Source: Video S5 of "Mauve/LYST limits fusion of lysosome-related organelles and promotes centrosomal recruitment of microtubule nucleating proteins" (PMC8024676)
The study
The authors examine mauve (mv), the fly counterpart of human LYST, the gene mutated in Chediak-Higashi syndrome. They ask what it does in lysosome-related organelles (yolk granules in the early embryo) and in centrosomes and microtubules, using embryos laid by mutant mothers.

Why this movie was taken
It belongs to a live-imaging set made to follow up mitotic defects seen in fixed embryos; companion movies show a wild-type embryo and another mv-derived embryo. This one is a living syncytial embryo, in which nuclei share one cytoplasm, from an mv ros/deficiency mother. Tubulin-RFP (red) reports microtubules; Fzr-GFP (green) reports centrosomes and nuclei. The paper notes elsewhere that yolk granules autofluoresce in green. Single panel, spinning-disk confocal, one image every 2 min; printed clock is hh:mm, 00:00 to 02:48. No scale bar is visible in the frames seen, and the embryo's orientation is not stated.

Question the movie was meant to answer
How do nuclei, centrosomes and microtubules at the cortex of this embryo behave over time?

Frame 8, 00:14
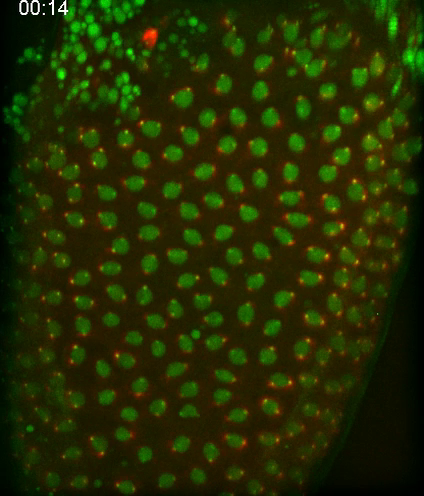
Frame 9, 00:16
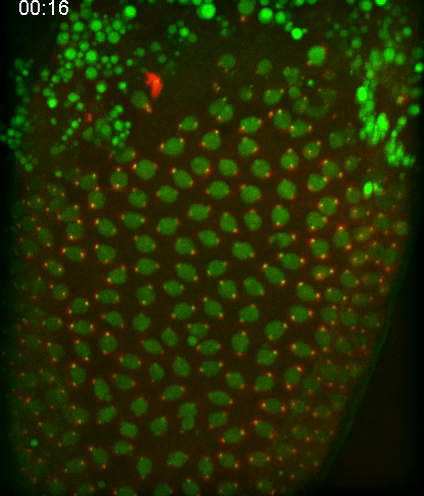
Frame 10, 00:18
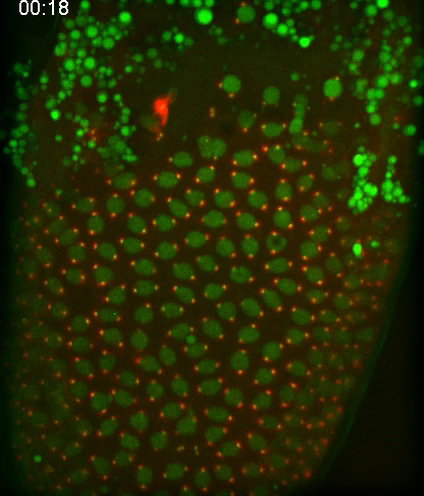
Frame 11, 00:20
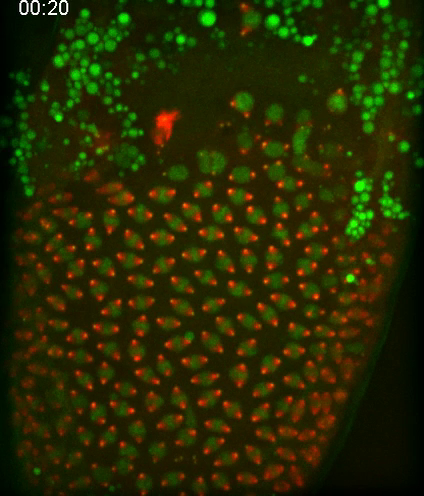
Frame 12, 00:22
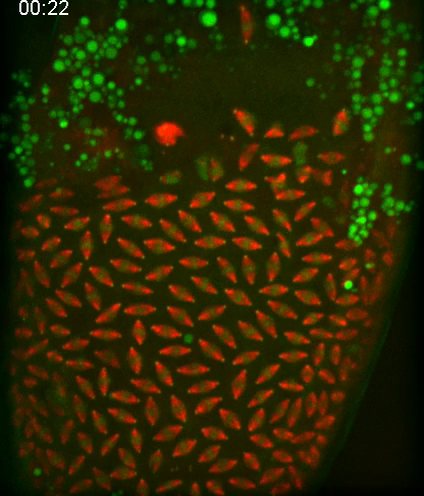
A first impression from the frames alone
An arrested spindle leaves mitosis only when its neighbours are leaving theirs. Seen: this body stays tubulin-filled from 00:14 or earlier through its neighbours' exit at 00:26-00:28. It loses tubulin at 00:48-00:52, as isolated and edge spindles exit, and is a round Fzr-filled nucleus by about 00:56. It refills by 01:06, ignores the exit at 01:14-01:20, then fades at 01:48-01:52 as nearby sparse spindles also disappear. Known: a spindle checkpoint can hold one spindle, and slippage usually follows slow cyclin loss. Inference: its exits may be gated by the surrounding cytoplasmic cycle, so it resists one exit signal and obeys the next, rather than slipping at its own time. It is one object and could be a polar-body-like structure, although Fzr foci at both ends and its return to a nucleus argue against that.

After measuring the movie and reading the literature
Stuck spindle outlasts neighbours, leaves near later exit
In one mutant fly embryo, an oversized spindle twice stayed in division while nearby nuclei finished and then left near the time a later group finished, but with one clear body, and one doubtful second, this cannot be told apart from a fixed limit of about 45 minutes.

The claim that exits are gated by the surrounding cycle could not be properly tested: there is no Cdk1, chromatin or checkpoint marker, no second rosario movie, and the start of the first mitosis is off view. What is seen is one body, in one embryo, with two prolonged mitoses.

The body surfaces with yolk at 00:14 as an irregular tubulin mass, seems to merge with an adjacent nucleus and becomes bipolar. Neighbours leave mitosis at about 27 min; it does not. It empties at about 51 min and becomes one Fzr-filled nucleus with two polar foci, without dividing. Near 65 min it re-enters together with a neighbour. That neighbour leaves at about 74 min; the body stays until about 110 min.

Neighbouring spindle area gives a local clock, with half-exits in the zone at 27, 48, 75 and 105 min. The body's two exits lag the nearest wave by 2.7 and 4.3 min. A second body at the right edge fades at 73 min beside a neighbour that leaves at 72. So 3 of 3 exits lie near a wave, P 0.02-0.05 against random phase. The evidence is weaker than it sounds: for the main body alone P is 0.04-0.14, with one exit per body 0.04-0.07, and all tests were post hoc.

Two measurements count against the reading. The second body dims by about half at 50-54 min, just as its neighbours exit, then recovers, so it may have partly responded or moved out of focus. The main body's last exit coincides with fast movement, without a clear nucleus afterwards.

The strongest rival is a fixed slippage time near 45 min. The second stay lasts 44 min and the first up to 46.5. Two neighbour cycles take about as long, so a timer can mimic gating in up to 47% of simulated runs, depending on the unseen entry. A polar body is unlikely; bleaching cannot give abrupt loss, a nucleus and then return.

No left-behind spindle was seen between divisions in the wild-type or mv3/Df movie, though neither has surfaced nuclei. The paper states that surfaced yolk nuclei keep cycling and shows this body unmarked in Figure 3E; Figure 5 is unrelated. The nearest work opened, binucleate yeast, has separate anaphases but shared spindle disassembly. What is left as new is a description: a fly nucleus that outlasts one exit and leaves near a later one. Its cause stays open.

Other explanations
1. Fixed slippage time of about 45 min: about 40%. A's second stay is 44 min; its first is 36.5 to 46.5 min (entry not seen); B's is at least 44.5 min. In a simple simulation a 45-min timer puts both of A's exits within 5 min of a wave in 38-47% of runs if A entered at 00:04 (sd 2-4 min), but 7-15% if it entered at 00:10. The unseen first entry decides it.
2. Coincidence with broad neighbour waves, or each exit set by slow spindle repair: about 25%.
3. Polar body: about 5%. Against: Fzr foci at both poles, interphase nucleus, re-entry with a neighbour.
4. Focus, bleaching or splice artefact: under 5% for A's first cycle (a check shows no repeated frames; at 00:52-00:56 centrosomes stay sharp while the nucleus fills). Higher for A's last exit and for B's dip at 00:52-00:56.
5. Identity switch: unlikely for A; possible for B during fast flow at 00:54-01:02.
The first two and the gate compete on exit timing; the last three concern what the object is.

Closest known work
Nearest opened: PMC6602339, binucleate yeast zygotes. Same: nuclei sharing a cytoplasm time anaphase separately, yet spindles disassemble together in 83.3% of 47 zygotes. Differs: yeast, closed mitosis, two nuclei. Left as new: in a fly syncytium, one body outlasting one exit and leaving near a later one, 2 of 2 mitoses, mechanism untested.
PMC6027351 (opened): Spindly-depleted fly embryos with metaphase arrest, fused spindles and asynchrony; fixed, no exit timing.
PMC5374399 (opened): live fly nuclei fusing to higher ploidy; no skipped exit in the passages read.
PMC8024676 (source, opened): surfaced yolk nuclei keep cycling; no timing.
PMC3813724 (not opened, abstract): mitotic waves in the fly syncytium.
Not reachable: Riparbelli and Callaini 2003 on yolk nuclei; two-spindle vertebrate cells (recalled, searched in a check, not found). Either could hold a closer precedent.

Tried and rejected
Automatic track in a check lost A; redone with waypoints. First clock script gave no output; replaced. Hand-read half-exits replaced by interpolated ones, which raised P from about 0.03 to 0.03-0.05 for the zone. Zone background medians gave no clear independent clock (by eye). Object G dropped as ambiguous. List of leftover spindles was swamped by centrosomes and edge spindles. Tests that could not be run: chromatin or checkpoint status, Cdk1 activity, the start of A's first mitosis, other rosario embryos.

